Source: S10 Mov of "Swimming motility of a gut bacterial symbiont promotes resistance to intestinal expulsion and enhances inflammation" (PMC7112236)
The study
The authors image live larval zebrafish, raised germ-free and then colonised with one gut bacterium (a Vibrio strain), by light sheet fluorescence microscopy. They ask how bacterial swimming motility affects colonisation and the host.

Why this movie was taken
The bacteria (ΔmotGOF, magenta, dTomato) lack the flagellar motor genes pomAB but carry a switch that expresses pomAB when the inducer aTc is added. The fish carries tnfa:GFP (green), a reporter of expression of the proinflammatory cytokine TNFα in host cells. It is filmed in the foregut region 24 h after aTc was added to an established population. The switch also makes green sfGFP in induced bacteria, reported as dim beside the host signal; gut contents, yolk, swim bladder and ventral skin can autofluoresce. The montage has three parts in sequence: a z-stack stepping through single planes (depth, left-right, printed in µm at upper right; arrows mark host cells and bacteria), a 3D rendering, and a real-time movie of one optical plane (clock in seconds). Scale bars 50 µm.

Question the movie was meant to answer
Where are reporter-positive host cells and bacteria relative to each other and to the gut, and how do the bacteria behave in real time?

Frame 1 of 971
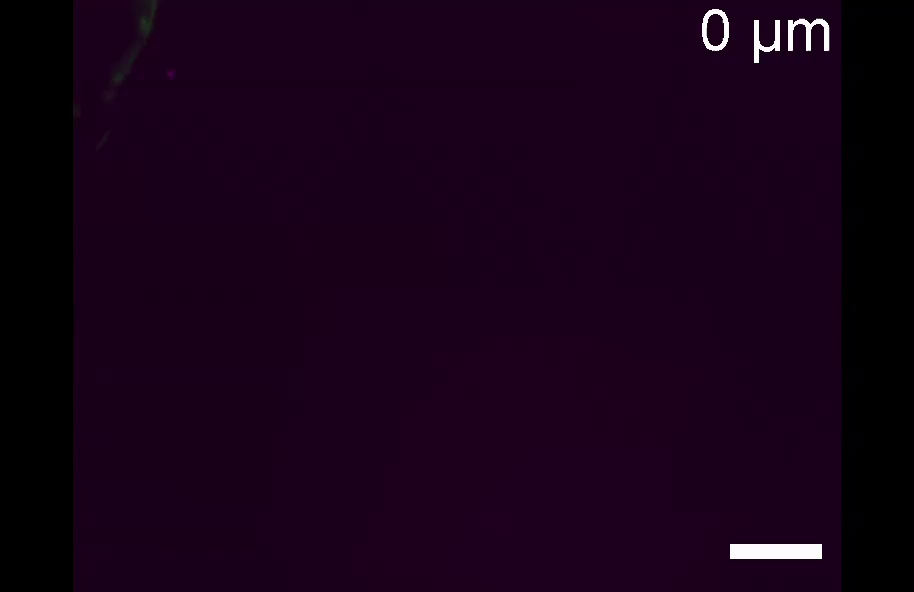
The system is the foregut of a larval zebrafish: an epithelial tube whose lumen holds food, mucus and microbes, backed by immune cells such as macrophages and neutrophils. This fish carries a single Vibrio strain. In Vibrio, PomA and PomB form the sodium-driven stator that turns the polar flagellum, so bacteria lacking them cannot swim; aTc restores pomAB, and 24 h later the population should have had time to regain motility. In other work, zebrafish Vibrio is highly motile and planktonic, and shifting it to an aggregated state makes it more vulnerable to peristalsis and expulsion (PMC13229379). Host cells that detect bacterial products can switch on tnfa, which the GFP reporter reveals. The movie therefore asks where tnfa-expressing cells lie relative to dTomato-labelled bacteria, and whether those bacteria swim.

The stack begins at 0 µm, at one side of the animal and apparently outside the gut, since neither lumen nor a bacterial population is in focus. A thin, curved strip carries mainly GFP-channel signal with only a trace of dTomato; it could be a tissue surface with autofluorescence or with tnfa-expressing cells, and this plane cannot settle it. A lone dTomato-channel speck is too little to call a bacterium, and the even background is a display floor rather than tissue light. Inflammation and motility cannot yet be judged.

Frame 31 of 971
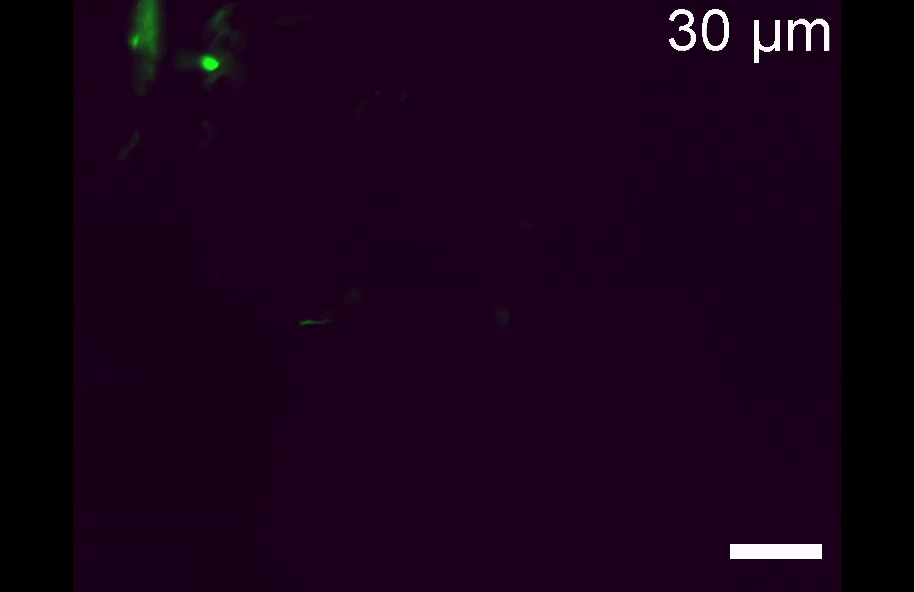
Moving inward, the focal plane enters tissue holding discrete GFP-positive host structures, so tnfa-expressing cells may already be present outside any gut region in focus. These changes reflect depth, not cells moving or switching on the reporter.

Between about 24 and 30 µm a cell-sized object comes into focus beside the earlier curved strip, with a bright compact body and irregular projections. That shape fits a tnfa-expressing immune cell, possibly a macrophage, though shape alone cannot identify it. The strip, GFP-dominant from the start, is now broader and more than twice as bright, which favours reporter-positive cells in it without ruling out skin autofluorescence. Further along the body, a flat patch about 30–35 µm long comes into view by 14–16 µm and thins to a line by 22–30 µm, as a flattened cell or tissue surface cut at changing depths would.

The lone dTomato speck swells to a disc several micrometres across by 10 µm and is gone by 16 µm, too large when blurred to be read as one bacterium. Small specks at 10–16 µm mostly drop out deeper; several carry both signals, so they are not clearly bacteria. No bacterial population or lumen is evident, so the host–bacteria relationship remains open.

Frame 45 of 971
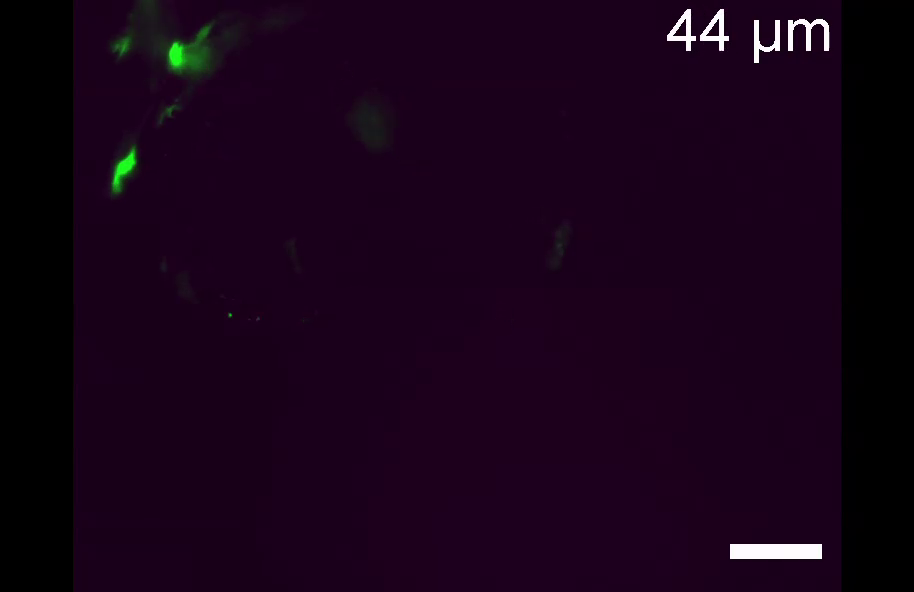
At 36–44 µm more GFP-positive cells come into focus, so tnfa expression probably involves several cells scattered in one patch of tissue, with no lumen or bacterial mass yet in view. The reporter-positive object from the last note now looks like at least two neighbours, because a second bright body appears beside the first at 36 µm and stays sharp while the first blurs. I had treated it as one cell, though a single lobed cell remains possible.

A separate spindle-shaped cell, about 25 µm long with tapering ends, brightens steadily from 36 µm as the plane reaches its body. This elongated form fits a macrophage or another tissue-resident cell, but the reporter shows tnfa expression, not cell type.

Fainter, diffuse patches deeper in the body could be weak expression or autofluorescence. The few puncta appearing along a curved line at 42–44 µm perhaps trace a tissue boundary; their mixed signals do not establish them as bacteria.

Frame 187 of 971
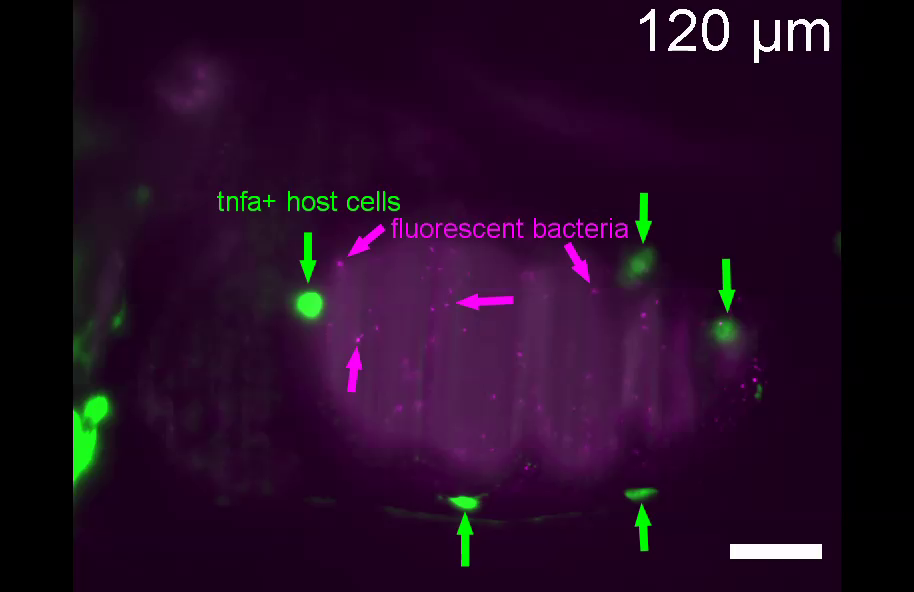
The plane now passes into the foregut lumen, showing dispersed bacteria inside and tnfa-expressing host cells around it. By 68 µm reporter-positive cells lie along a curved boundary. Anterior to the lumen, a compact dTomato body about 10 µm across comes into focus at 60–64 µm and, at 64–68 µm, touches and partly overlaps one of these cells in a single plane; a short row of dTomato puncta runs beside it, the lowest meeting a second reporter-positive cell at 72–78 µm. True contact is therefore likely, and host uptake of bacteria possible, though autofluorescent material is not excluded. From 84–92 µm many dTomato puncta appear together with several bright host cells near the gut's narrower end, and by 116–120 µm the lumen is a glowing body about 200 µm long. This corrects my earlier idea of one local patch: tnfa-positive cells border the gut on several sides.

The arrowed bacteria are mostly separate points rather than a dense clump, as expected of a planktonic, swimming Vibrio population. Their stillness at 120 µm says nothing about motility, because one plane is being held for labelling. The lumen's diffuse glow, present in both channels, is probably mostly autofluorescent contents.

A rounded, roughly 15 µm cell abuts the broad end of the lumen, while flattened ones lie along a thin ventral layer outside it. These shapes would fit immune cells, but do not identify them. Most host cells and bacteria occupy separate compartments here, so signalling across the epithelium by bacterial products is plausible, but untested.

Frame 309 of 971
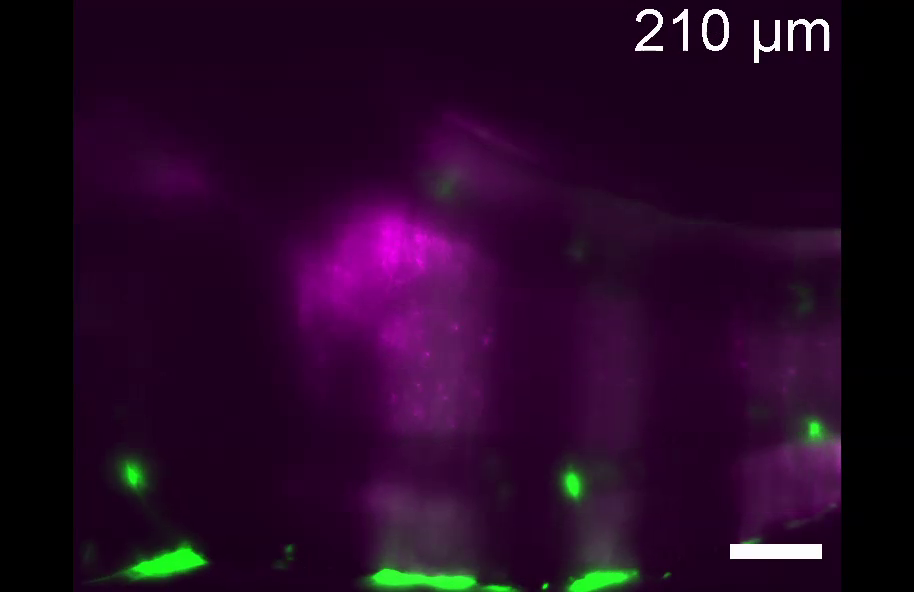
The foregut lumen holds dispersed bacteria through its depth, while tnfa-expressing cells sit in the surrounding tissue, so the two populations stay largely separate across planes. Individual dTomato puncta persist from 120 to 150 µm, but at 150 µm they crowd toward the lumen's broad anterior-dorsal part, which qualifies my description of an evenly scattered population. From about 160 µm a dTomato haze builds there and is strong by 210 µm, with puncta resolving along its edge. It carries almost no GFP-channel signal, unlike the dual-channel glow of the contents beside it, so a dense crowd of bacteria too close to separate is the likelier source. In the paper's wild-type companion movies, a mass of motile Vibrio too dense to resolve fills this same part of the foregut. Between about 170 and 200 µm a faint dTomato strand links the haze to a smaller body further anterior, perhaps along the oesophagus.

At 150 µm two rounded, strongly reporter-positive cells, about 15–20 µm across, flank the gut dorsally and ventrally, as immune cells in the surrounding tissue might. The smooth arc above the gut is probably the swim bladder wall. Mixed-signal bands beneath the gut, from 150 µm, are probably yolk, placing the thin ventral layer outside the yolk, likely in skin. Its very bright flat patches could include autofluorescence. Dark gaps across the lumen from 170 µm look like light-sheet shadows, not bacteria-free zones.

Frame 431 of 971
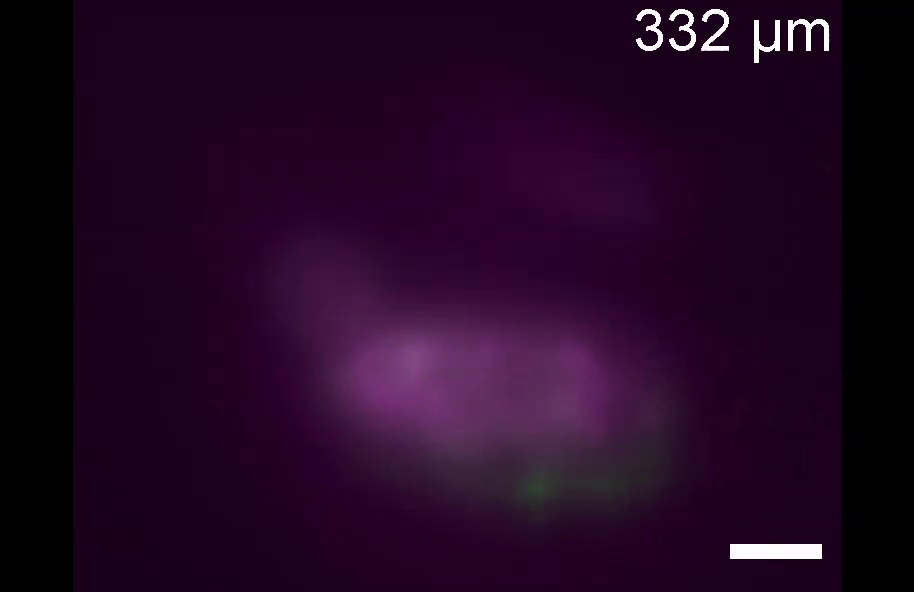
The plane leaves the foregut lumen by its far side, and the bacteria end with it while tnfa-expressing host cells continue into the tissue beyond. At 230 µm only a few dTomato puncta remain beside the shrinking anterior-dorsal haze, and both are gone by 250 µm. Their shared disappearance, with the haze still almost free of GFP-channel signal, fits one bacterial population inside the lumen, dense in one part and dispersed elsewhere.

Between 230 and 250 µm, different rounded, strongly reporter-positive cells of about 15–20 µm come into focus, with smaller, dimmer irregular bodies near the second. They extend the reporter-positive population to this flank of the gut and could be immune cells; no bacteria are resolved among them, so any bacterial stimulus may act across the epithelium.

The ventral layer forms a nearly continuous curved line at 250 µm, then breaks up, supporting skin, with autofluorescence still possible. From about 280 µm a smooth, mixed-signal, dome-shaped body without puncta appears, probably yolk and blurred by depth at 332 µm.

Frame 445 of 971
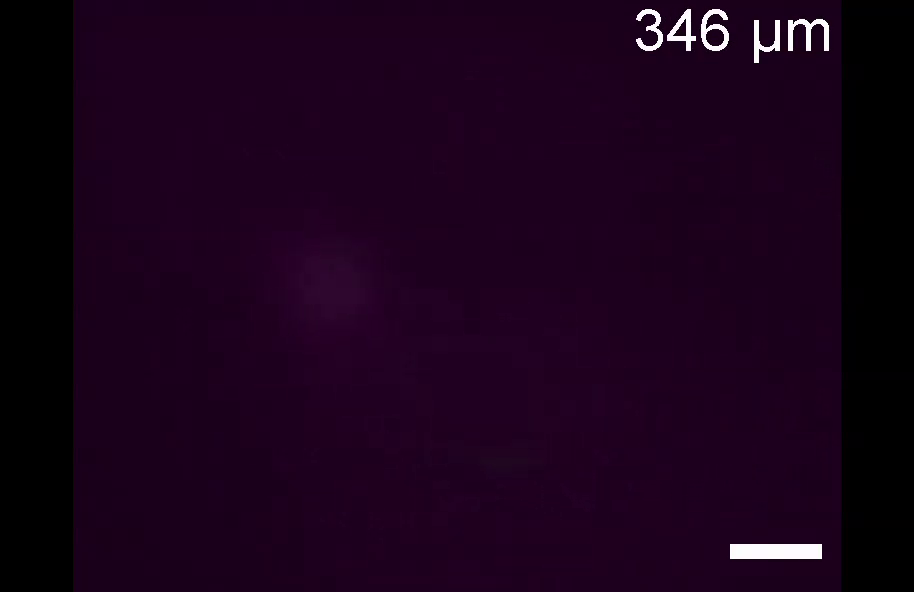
The optical plane leaves the animal through its far flank, so the fading signals reflect depth rather than cells losing tnfa expression or bacteria dying. The smooth body I read as yolk loses most of its dTomato-channel signal by 338 µm, leaving a weaker GFP-channel haze that shrinks and is gone by 346 µm. Its ventral edge keeps a small GFP-channel patch until about 344 µm, as expected if a thin outer layer, probably skin, wraps the yolk. Autofluorescence or scattered tnfa expression could each produce that signal, and no cell outlines are sharp enough to decide.

A faint, rounded patch about 40 µm across outlasts the yolk, anterior and dorsal to it. Without puncta it is probably blurred or autofluorescent tissue rather than bacteria.

Across the whole stack, the dispersed bacterial population stayed at the middle depths holding the lumen, while tnfa-positive cells extended toward both flanks. The exception is the dTomato body and puncta at 60–80 µm, anterior to the lumen and against host cells. Motility remains untested.

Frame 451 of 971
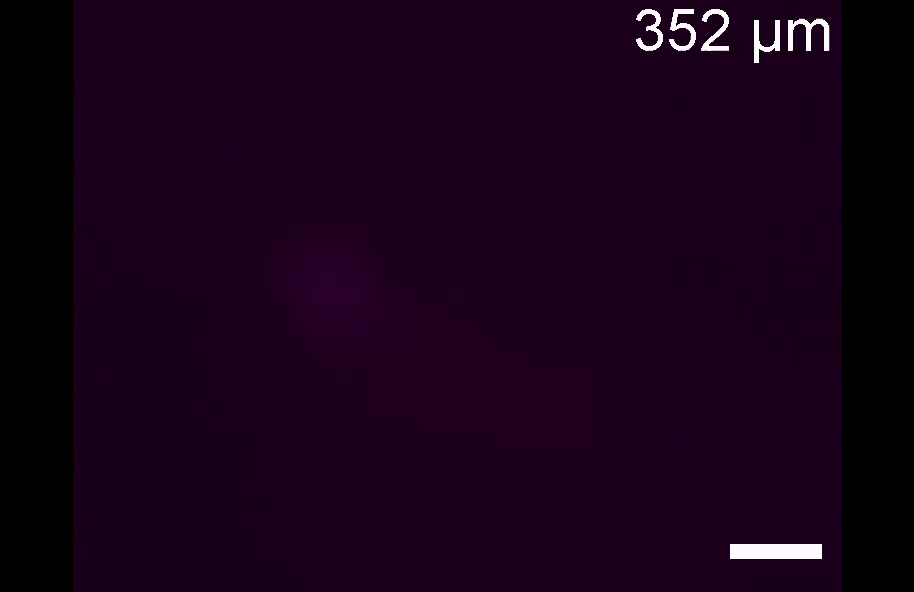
The stack has all but left the animal by 352 µm, with no tnfa-expressing cell or bacterium resolved, so these last 6 µm add no new host–bacteria contact. The rounded patch anterior and dorsal to the yolk remains the only distinct signal. It loses its weak GFP-channel component between 346 and 352 µm but keeps a faint dTomato-channel haze in the same place. Signal in both channels, smooth edges and no puncta fit broad-spectrum autofluorescence from blurred tissue better than dTomato-labelled bacteria or a tnfa-expressing cell, though at this brightness the source cannot be identified.

The small ventral patch that I took for the outer layer around the yolk also disappears by 348 µm, slightly later than I stated, as expected when the focus passes beyond the body surface. This fading tracks depth, so it says nothing about reporter expression changing over time or about bacterial swimming.

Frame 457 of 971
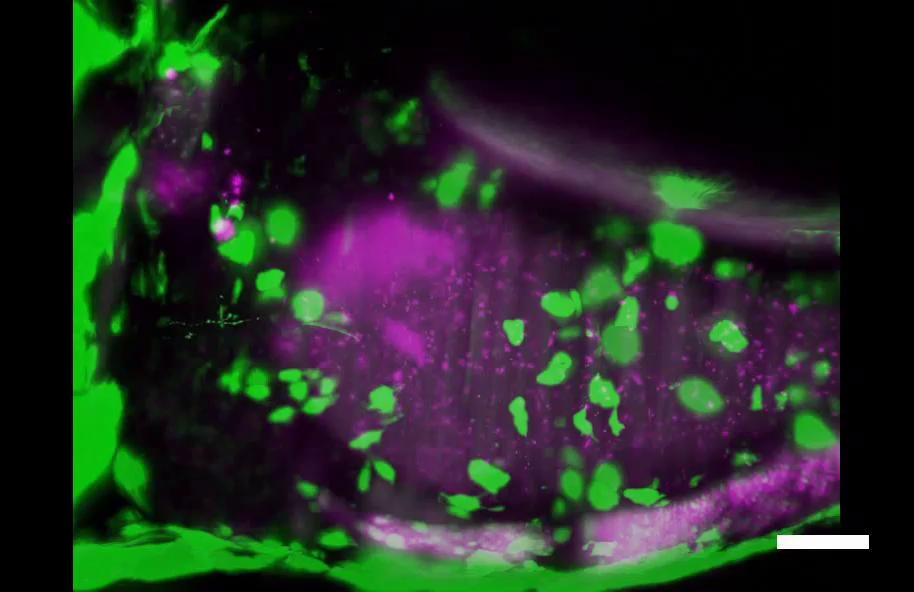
The reporter-positive population proves large and widespread: the stack's depths are now combined in a 3D rendering, showing dozens of tnfa-expressing host cells around the foregut while dTomato puncta fill the lumen. The sudden brightness is a change of display, not a burst of expression. Cells that seem to lie among the bacteria may sit in front of or behind the gut, since this view superimposes depths.

The cells, mostly 10–25 µm across, are rounded, lobed or tapered, and a group of smaller ones clusters anteroventral to the gut. One near the swim bladder wall has radiating projections. This variety fits a mixed or mobile immune population, though epithelial or other cells could contribute.

Anterior to the lumen, a compact dTomato body overlaps reporter-positive cells beside a short row of puncta; these met in single planes of the stack, so projection alone does not explain the overlap. Engulfed bacteria are possible, but autofluorescent material could look the same. A second, more diffuse dTomato body lies just anterior to them and much deeper. The dTomato haze stays confined to the anterior-dorsal lumen, as a dense bacterial crowd there would.

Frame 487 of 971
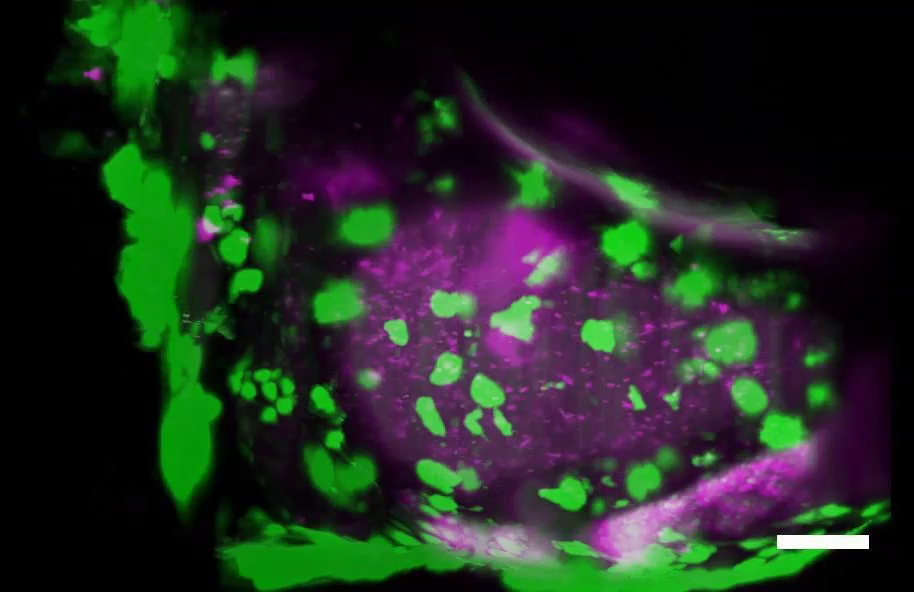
The tnfa-expressing cells that seemed to sit among the bacteria mostly lie in tissue to one side of the foregut, as the turning rendering now shows. A group overlying the lumen shifts anteriorly by about 60 µm while the dTomato haze in the lumen shifts posteriorly, so the two occupy different depths. Other reporter-positive cells move with the haze, which puts host cells on both flanks. This parallax is a change of view, not cell migration.

The haze also separates from a crowd of bacterial puncta now exposed anterior to it, so it is not simply those puncta blurred; a second, denser crowd further in remains the likelier source. The puncta look like short streaks, probably from depth blur rather than swimming.

The compact dTomato body anterior to the lumen stays attached to its reporter-positive neighbours, making chance overlap less likely, while the diffuse body beside it slides away posteriorly with the deep haze. The compact body fits engulfed bacteria or autofluorescent material in or beside those cells. The anteroventral cells also stay together, supporting a real cluster.

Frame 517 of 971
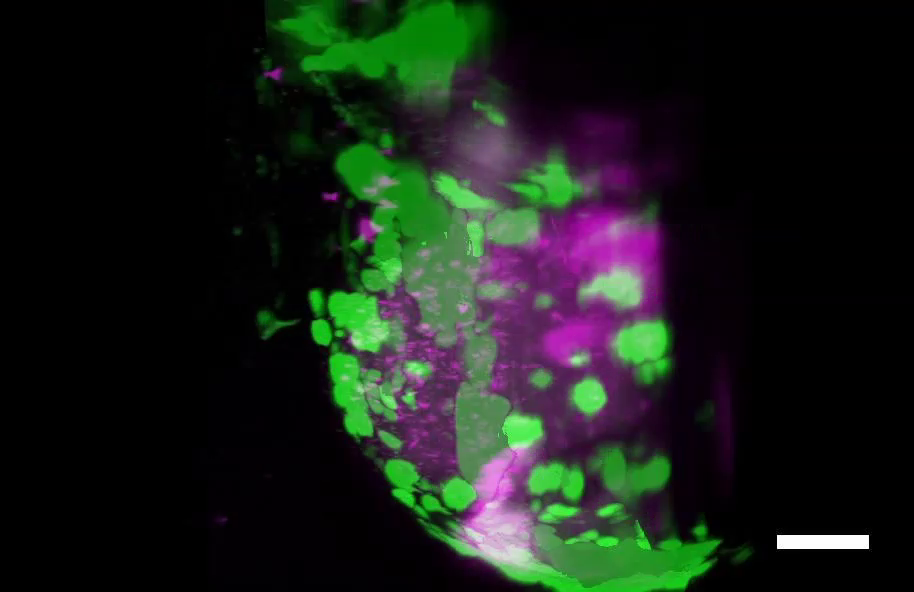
The foregut is now seen almost end-on, from its posterior side, and its tnfa-expressing cells form a partial shell around the bacteria-filled lumen. The group that once overlaid the bacteria swings to the near flank and lines up along its curved edge, with the puncta mostly inward of it. That supports reporter-positive cells in surrounding tissue, perhaps immune cells sensing bacterial products across the epithelium, though the gut wall itself is unlabelled. The bright anterior sheet crosses the lumen only in projection.

The dTomato haze resolves into two smooth bodies toward the far flank, while sharp puncta dominate the near and middle lumen. Dense bacteria remain its likelier source, and light scatter may hide individual bacteria there.

A GFP-positive cell with thin processes stands isolated outside the near flank, possibly in skin or fin, so reporter signal is not confined to the gut's surroundings. The compact anterior dTomato body stays beside reporter-positive cells but shifts slightly outward of them. It therefore lies a little nearer the body surface than their centres, so it abuts them rather than filling them, though partial uptake is not excluded.

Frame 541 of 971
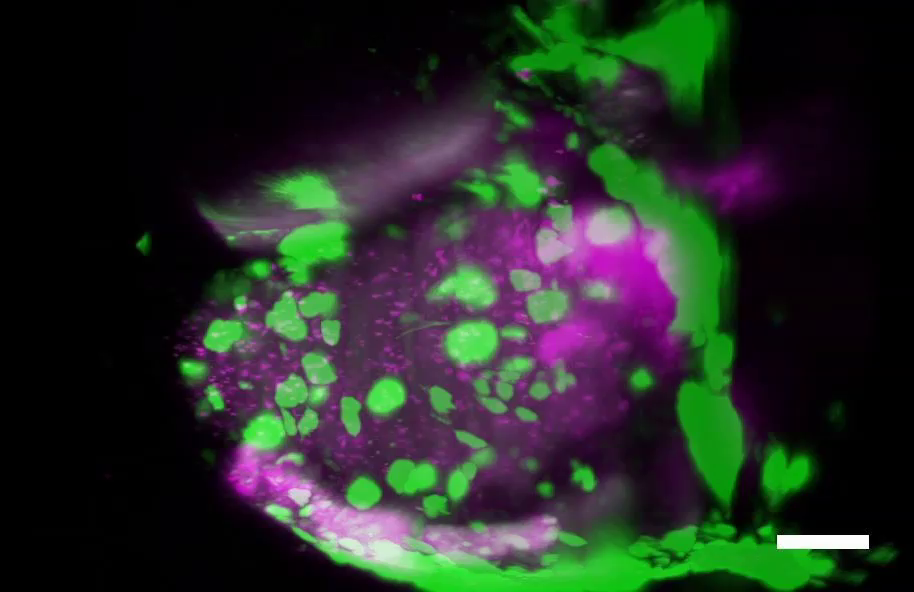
The tnfa-expressing population turns out to be a scatter of separate cells and small groups over the gut's flank, as the rendering rotates from end-on to a broad side view. I called it a partial shell, but much of that dense edge was cells lined up along the line of sight. The spacing, with rounded cells of 10–20 µm and a cluster of smaller elongated ones, fits individual immune cells better than a uniformly responding epithelium, without identifying them.

The bacterial streaks shorten into puncta as the view turns, supporting depth blur rather than swimming. Puncta spread widely through the lumen, while the two dTomato hazes stay toward its anterior end. The anterior GFP-channel sheet swings clear of the lumen, confirming that its crossing was projection. The ventral mixed-signal patch opens into a strip about 175 µm long inside the outer layer, consistent with yolk.

The isolated branched cell probably reappears as a thin fibre over the lumen.

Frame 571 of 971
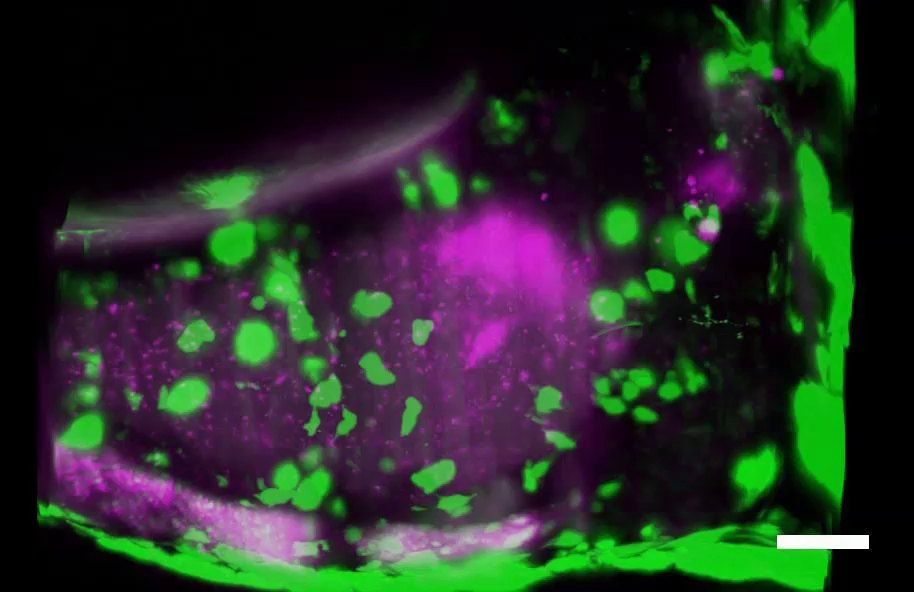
The bacteria remain inside the foregut as many host cells prove to lie outside it: the rendering has turned on to a side view from the opposite flank, so these shifts are parallax, not migration. Three tnfa-expressing cells that looked whitened against the dTomato haze swing anteriorly, and the two rounded ones lose that tint once clear of it. Their apparent dTomato signal was therefore overlap, not engulfed bacteria. The cluster of small reporter-positive cells also moves off the lumen to its anteroventral side, confirming it lies at a different depth.

Anterior to the lumen, a small reporter-positive cell keeps a mixed-signal spot away from the haze and travels with the short row of puncta, so those belong together. Engulfed bacteria or autofluorescent granules could explain this. The more diffuse dTomato body is a separate object: it stood well apart from these cells in the previous view and only now overlaps them, because it lies about 100 µm deeper.

